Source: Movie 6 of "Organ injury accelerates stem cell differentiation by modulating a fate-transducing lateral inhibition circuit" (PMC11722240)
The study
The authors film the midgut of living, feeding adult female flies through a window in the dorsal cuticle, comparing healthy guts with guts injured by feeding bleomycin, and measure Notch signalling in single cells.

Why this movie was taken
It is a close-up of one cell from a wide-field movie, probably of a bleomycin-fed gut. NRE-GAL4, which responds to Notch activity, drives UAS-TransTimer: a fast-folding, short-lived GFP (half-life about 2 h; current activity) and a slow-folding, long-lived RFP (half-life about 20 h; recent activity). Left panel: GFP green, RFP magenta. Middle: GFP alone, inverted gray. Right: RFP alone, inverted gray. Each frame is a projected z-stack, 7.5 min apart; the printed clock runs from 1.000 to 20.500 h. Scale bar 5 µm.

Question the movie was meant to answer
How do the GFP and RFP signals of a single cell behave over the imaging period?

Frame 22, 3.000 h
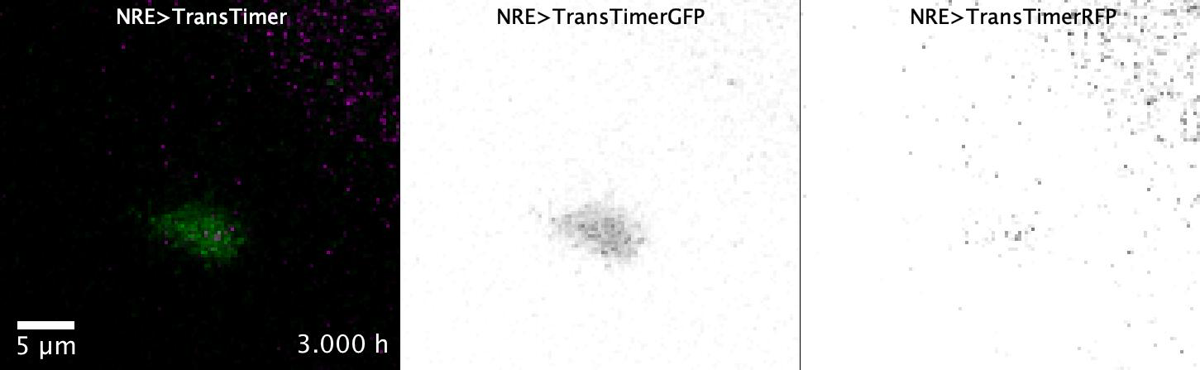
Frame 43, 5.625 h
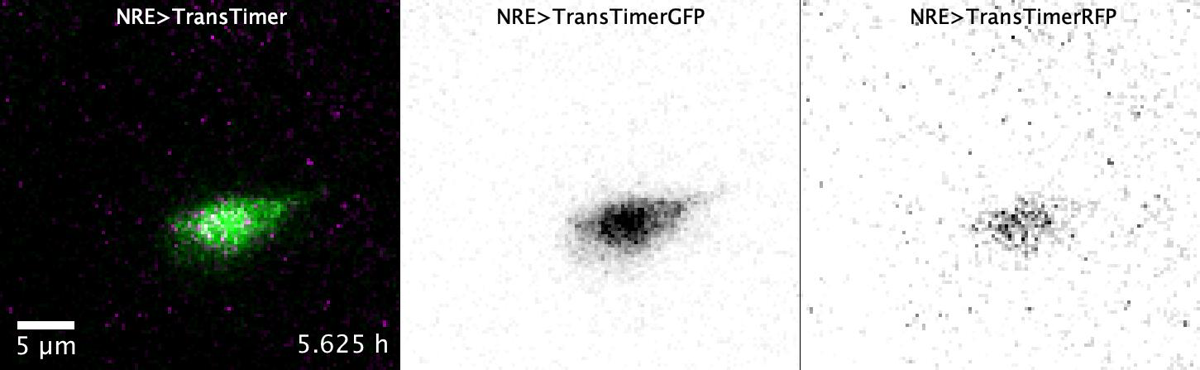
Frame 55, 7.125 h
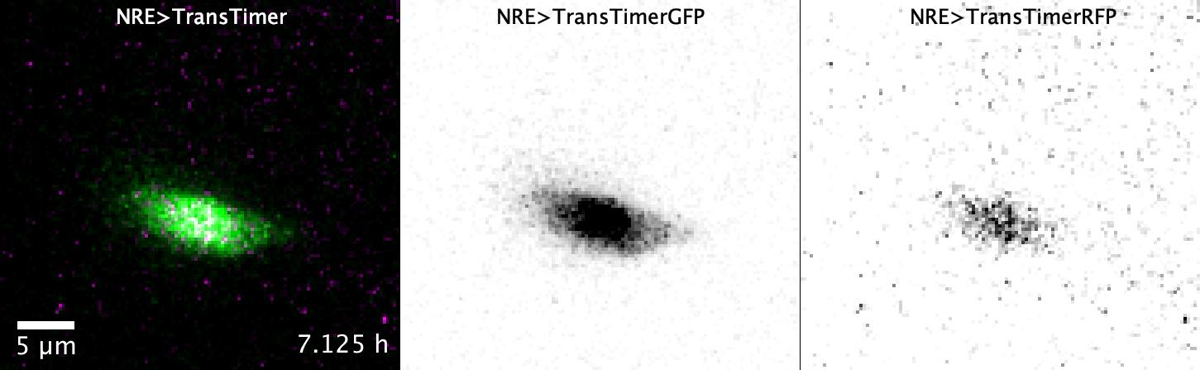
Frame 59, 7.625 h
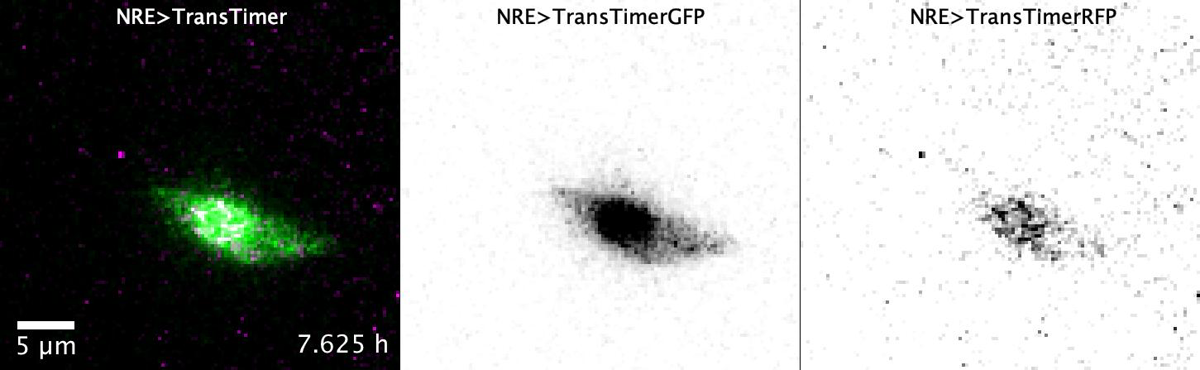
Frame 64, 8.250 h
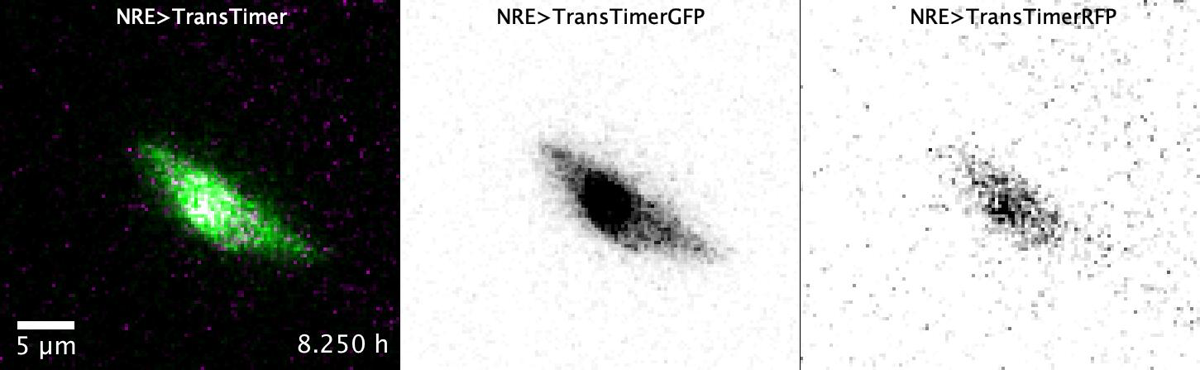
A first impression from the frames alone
One cell shows a complete rise and partial fall of Notch reporter without dividing. In the frames, GFP starts near background, is recognisable by about 1.25 h, is high by 7-10 h, and pales over the nucleus from about 13 h. RFP appears near 3 h and outlasts the GFP decline. The GFP-before-RFP order at onset fits a fresh start, and the shift toward RFP over the nucleus after 13 h fits falling synthesis. Both follow from the known timer design. My inference is that Notch output in this progenitor is a long pulse of roughly half a day, not a permanent switch, and that high output ends before obvious enterocyte identity. Saturation between about 7 and 13 h hides the true peak.

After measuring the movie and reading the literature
One gut cell's Notch signal rises, then fades
In an injured fly gut, one undivided cell switches on a Notch reporter, brightens for about ten hours and then dims as it swells; the source paper already plots this very cell, and part of the dimming may be dilution or fading rather than Notch turning off.

What could not be tested comes first: the files hold no raw 3D sums, no constitutive-timer control and no fate marker, so the cause of the fall is inferred.

After injury, some fly gut progenitors receive a Notch signal, become enteroblasts and enlarge into enterocytes. The reader saw one cell switch its Notch reporter on and partly off without dividing. That is there, in 1 of 1 cell. GFP appears by about 1.25 h and RFP about 1-1.5 h later, a fresh start. Local GFP peaks near 11 h and ends at 28%. The one clean two-body frame is a motion double.

The clip is Movie 6, Cell 4, and the same cell can be followed in Movie 2. Fig 4i plots exactly this trace; the paper counts 53 of 93 injured-gut cells against 8 of 32 healthy ones with both phases; Fig 7 draws the pulse. FlyVAB had already shown Notch falling in an enlarging enteroblast and its enterocyte. Nothing in the main observation is new.

The interpretation is partly supported. In the same gut 33 of 40 spots lose more than half their GFP, but 3 of 40 do not, so uniform bleaching is not the whole cause; GFP falls more than RFP in all 40. Both fit falling Notch output. Yet the followed cell's area grows 1.7-fold after 11.5 h, and its total GFP stays flat to 14.5 h, then only halves. Inversion gives a gradual decline to about 20% of peak production, not an end.

Evidence against a clean reading: the shift towards RFP is weak evidence for falling synthesis. Constant synthesis alone gives a 1.5-2.4-fold GFP/RFP fall; this clip shows 1.5-2.1-fold, Movie 2 about 2.5 and Fig 4i about 3.2. RFP should have kept rising, but falls, even allowing a 4 h lifetime, and RFP-only neighbours fade faster than a 20 h half-life allows, though that tracking is rough. Some dilution, depth loss, bleaching or display clipping is therefore acting, perhaps on both colours.

I judge a real but partial decline most likely (60%), with dilution and fading alone a serious rival (30%). The paper measures mean intensity in fixed-size spots, so the caution may extend to its rates, but I tested one cell. "Before obvious enterocyte identity" is untestable here, and the cell is already enlarging when GFP falls. "Half a day" is this cell's bright phase, filtered through GAL4, GFP and display, not a measured duration of Notch activity.

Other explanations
1. Dilution, spreading, depth or fading with roughly constant synthesis (about 30%). For: area rises 1.7-fold after 11.5 h; total GFP is flat to 14.5 h; constant synthesis after 10 h predicts a 1.5-2.4-fold GFP/RFP fall over RFP lifetimes of 4-20 h, overlapping the 1.5-2.1-fold measured; RFP falls when it should rise; RFP-only spots fade faster than expected. Against: total projected GFP halves; the unsaturated Fig 4i trace gives about 3.2-fold (by eye) and Movie 2 about 2.5-fold; 3 of 40 spots in the field do not dim.
2. Uniform bleaching or laser/display decline as the only cause (about 4%). For: 33 of 40 spots dim together. Against: 3 of 40 retain at least 0.8, and one rises 1.16-fold. Saturation in the display can hide loss in the brightest cells, so this control is weaker than raw data.
3. Abrupt shut-off near 13 h with passive decay (about 4%). Against: GFP half-time 3.1-5.4 h exceeds 2 h; predicted ratio shift 6-19-fold. GAL4 or mRNA perdurance could rescue it partly.
4. Older cell entering the volume (about 1%). Against: no RFP at onset.
5. Division (about 1%). Against: frame 28 is one frame of motion.

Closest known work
PMC11722240 (source, opened): same cell, trace and claim. Nearest other paper: PMC8546075 FlyVAB (opened): intravital NRE-GFP rises, then decreases in an enlarged enteroblast and its enterocyte (95-109 h, young gut); activation within 10-24 h in a hyperplastic gut; also a fall in enteroblasts detached from stem cells. It differs in reporter, sparse sampling and ageing instead of bleomycin.
PMC6277200 Martin 2018 (opened): Windowmount Notch reporter rise over about 7 h; passages read show no fall.
PMC6660218 TransTimer (opened): reporter design, pulse models, esg>TransTimer after bleomycin.
PMC5436070 (abstract only): growth and endoreplication of enteroblasts and new enterocytes after damage.
Left as new: no new biology; only a caution about how the fall is quantified.

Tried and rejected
Uniform bleaching as the only cause: disfavoured, 3 of 40 spots keep GFP. Division at frame 28: motion. A short RFP lifetime alone: even 4 h does not predict the RFP fall. RFP as an exact correction factor: rejected, because the display clips dim RFP and its true lifetime here is unknown. First tracker had merged seeds and is superseded by a check. Backward tracking of the rise in Movie 2 failed. Segmentation in Movies 3-5 is approximate. Global peak counts were too coarse.

